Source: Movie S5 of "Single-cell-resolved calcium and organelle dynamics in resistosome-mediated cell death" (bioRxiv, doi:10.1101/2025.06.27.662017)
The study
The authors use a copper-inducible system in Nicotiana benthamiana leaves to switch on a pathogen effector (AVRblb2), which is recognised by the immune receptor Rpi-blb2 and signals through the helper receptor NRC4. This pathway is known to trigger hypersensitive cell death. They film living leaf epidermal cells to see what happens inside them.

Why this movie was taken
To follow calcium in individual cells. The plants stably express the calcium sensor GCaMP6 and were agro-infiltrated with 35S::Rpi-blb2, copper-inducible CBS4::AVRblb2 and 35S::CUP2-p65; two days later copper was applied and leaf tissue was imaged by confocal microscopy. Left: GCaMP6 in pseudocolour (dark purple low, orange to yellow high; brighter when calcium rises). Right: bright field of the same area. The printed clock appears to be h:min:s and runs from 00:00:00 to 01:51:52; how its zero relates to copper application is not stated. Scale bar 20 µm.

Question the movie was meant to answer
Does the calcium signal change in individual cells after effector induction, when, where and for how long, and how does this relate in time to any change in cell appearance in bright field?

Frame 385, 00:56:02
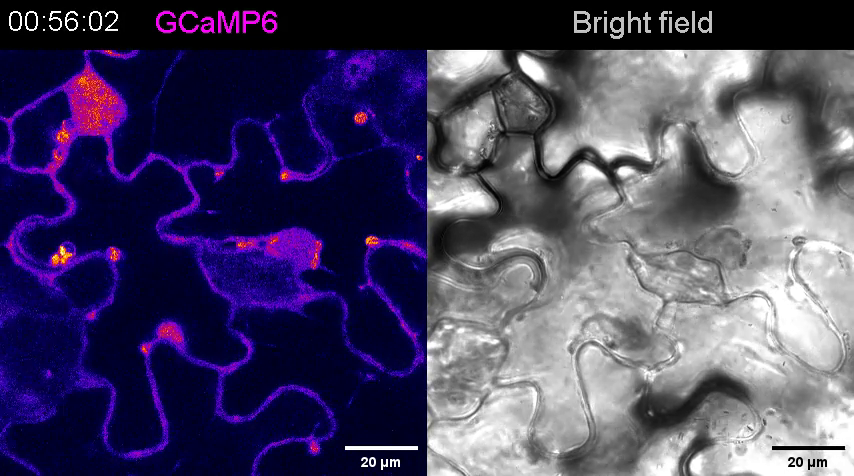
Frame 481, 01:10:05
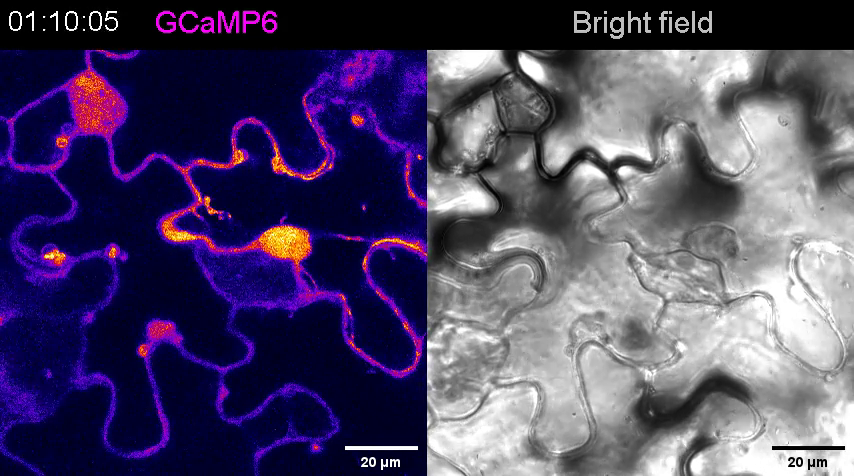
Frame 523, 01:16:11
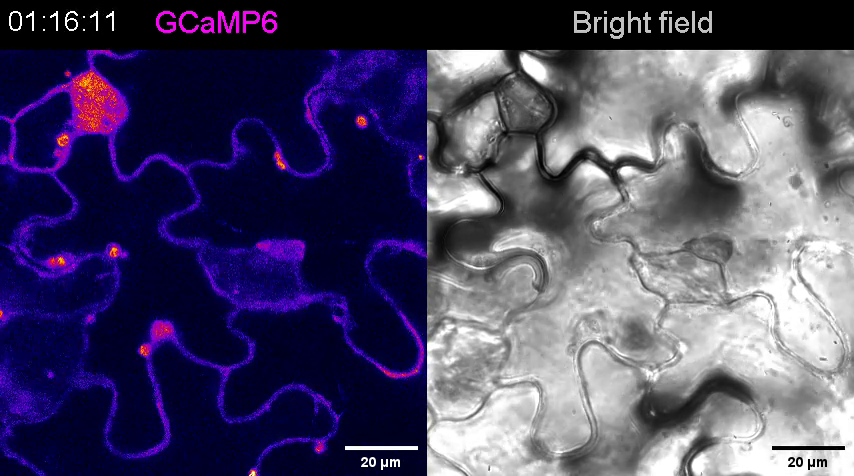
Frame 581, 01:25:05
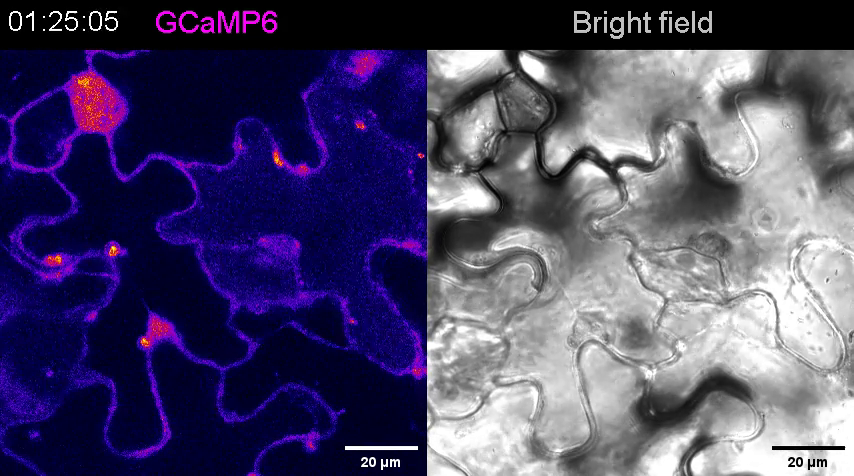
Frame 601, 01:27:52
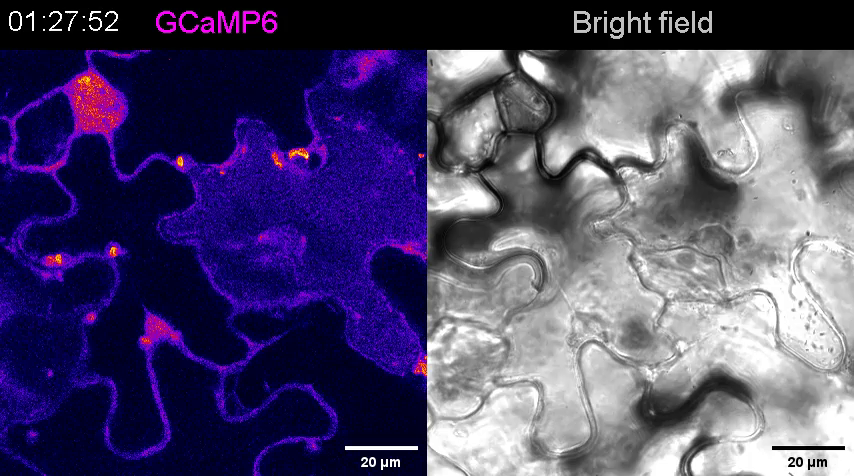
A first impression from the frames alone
Slow calcium rise, fall below the starting level, then about ten quiet minutes before the vacuole fails. Frames: GCaMP6 builds over minutes to a peak near 1:10, and by 1:12-1:13 nucleus and lobes are dimmer than before the rise. Until about 1:22 the lumen still excludes sensor while strands are gone and the cell is nearly motionless. Known: pumps return calcium to rest, usually not clearly below it, and GCaMP dims in acid. Inference: the fall may not be calcium clearance. It may mark a commitment step such as cytosolic acidification from a small tonoplast leak, sensor loss, or collapse of the driving force, well before bulk rupture. The hidden state between the transient and rupture may be the real point of no return.

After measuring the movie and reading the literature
Dim sensor after calcium spike: mostly already plotted
In the one dying leaf cell of this film, the calcium sensor ends up dimmer than before its spike in the nucleus and one lobe for about nine minutes until the vacuole starts to leak, a dip the authors already plot and whose cause this film cannot show.

What cannot be said comes first. This film has no pH reporter and no calcium-insensitive reference, so the cause of the dip, and whether it marks a commitment step, are untested. All that follows about the GCaMP dip rests on one cell.

In that cell, nuclear GCaMP6 peaks near 1:09:50 and by 1:13 sits at 0.70 of its pre-rise level; the left lobe sits at 0.56. Four of four neighbour regions stay at 0.91-1.09, so bleaching or a global focus change is not enough. The vacuole excludes sensor until about 1:21, then fills over roughly five minutes.

The fall is asynchronous. The upper edge and right loop are still above baseline over 1:13-1:21 (1.19 and 1.09), but decline later, and the summed in-plane signal of the cell drops to 0.62. So I do not claim that the dip spares the rest of the cell. The interval is not a standstill: strands bead and vanish, the nucleus contracts and particles appear in the lumen. Bright-field motion rises in the upper-right lumen, but in the mid-lumen only from 1:18.

The first reader's refuting test was a reference protein that drops too. It could be run only in other cells. In one S4 cell, calcium-insensitive mRFP falls in the centre from 80 to 17 and rises at one end from 49 to 92 around and after puncta. But whole-cell mRFP in the plane also falls, from 73 to 31, and that end had started at 85, so pooling is not the whole story. In one S20 nucleus, BFP-marked area shrinks by 44% within 4-6 min of puncta; its brightness is display-saturated. These show that local intensity at this stage is not a clean ion readout. They do not show why this S5 nucleus dims so fast, since contraction should concentrate a trapped sensor. In S6, RCaMP1h dips to 0.59 against 0.79-0.80 elsewhere, more slowly, which weakens but does not exclude a pH cause. On rupture the summed GCaMP signal rises to 2.05, which argues against complete sensor loss.

The source already holds most of this: Fig. 3B plots the dip in this movie although the text says "returned to baseline", and Fig. 7B orders nuclear and vacuolar failure. Fig. S4 and Fig. S15 were not opened. Acidification beginning with the calcium transient is known in root-cap death. Verdict: partly confirmed observation, plotted in the source; mechanism cannot be told from these data.

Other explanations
(a) Acidification quenching GCaMP, 0.20. For: in root-cap death pH starts to drop with the calcium transient (PMC7615778) and drops about 9 min before vacuole collapse (PMC11530775). Against: a dip also appears with RCaMP1h, expected to be less pH-sensitive (from memory, unchecked), though slower; summed GCaMP rises to 2.05 on mixing with vacuolar sap, though vacuolar calcium could mask acid. Test: pH sensor, not available.
(b) True calcium undershoot below a raised resting level, 0.15. For: upper edge climbs from 60 min. Against: nucleus and lobe fall below every 8-min block mean within 30-66 min.
(c) Sensor leakage or loss, 0.10. For: summed signal 0.62. Against: recovery to 2.05 on rupture, although slice geometry and calcium-driven brightening mean this does not count molecules.
(d) Focus, bleaching or display alone, 0.10. For: one optical plane, nucleus shifts and shrinks. Against: 4 of 4 neighbour regions at 0.91-1.09, little lateral drift, nucleus still outlined in bright field.

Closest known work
Nearest: PMC7615778 (opened), Arabidopsis root-cap death. Same: calcium transient, then nuclear envelope leakage, with vacuolar collapse on average about 10 min after envelope leakage; acidification starts with the transient in 14 of 18 cells, with separate ratiometric calcium and pH sensors. Differs: developmental death, no resistosome. PMC11530775 (opened), review: acidification precedes vacuolar collapse in root cap and poppy self-incompatibility; for resistosome death the passages read describe calcium influx. PMC11467418 (search result only): NLR death initiated at the vacuole. Left as new: only the untested idea that NRC4 death has the same early acidification, and the uneven decay between regions of one cell.

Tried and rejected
Bleaching or global focus as sole cause: 4 of 4 neighbour regions 0.91-1.09. Purely local dip: weakened by the summed 0.62 and rim 0.73. Fully motionless interval: not supported, although mid-lumen motion rises only from 78 min. Nuclear area by threshold: unreliable after 72.5 min and in one baseline window (278 px at 55-60 min), so only values around the peak up to 72 min are used. BFP-NLS brightness: display saturated. First S4 measurement failed on memory, rerun in a check.

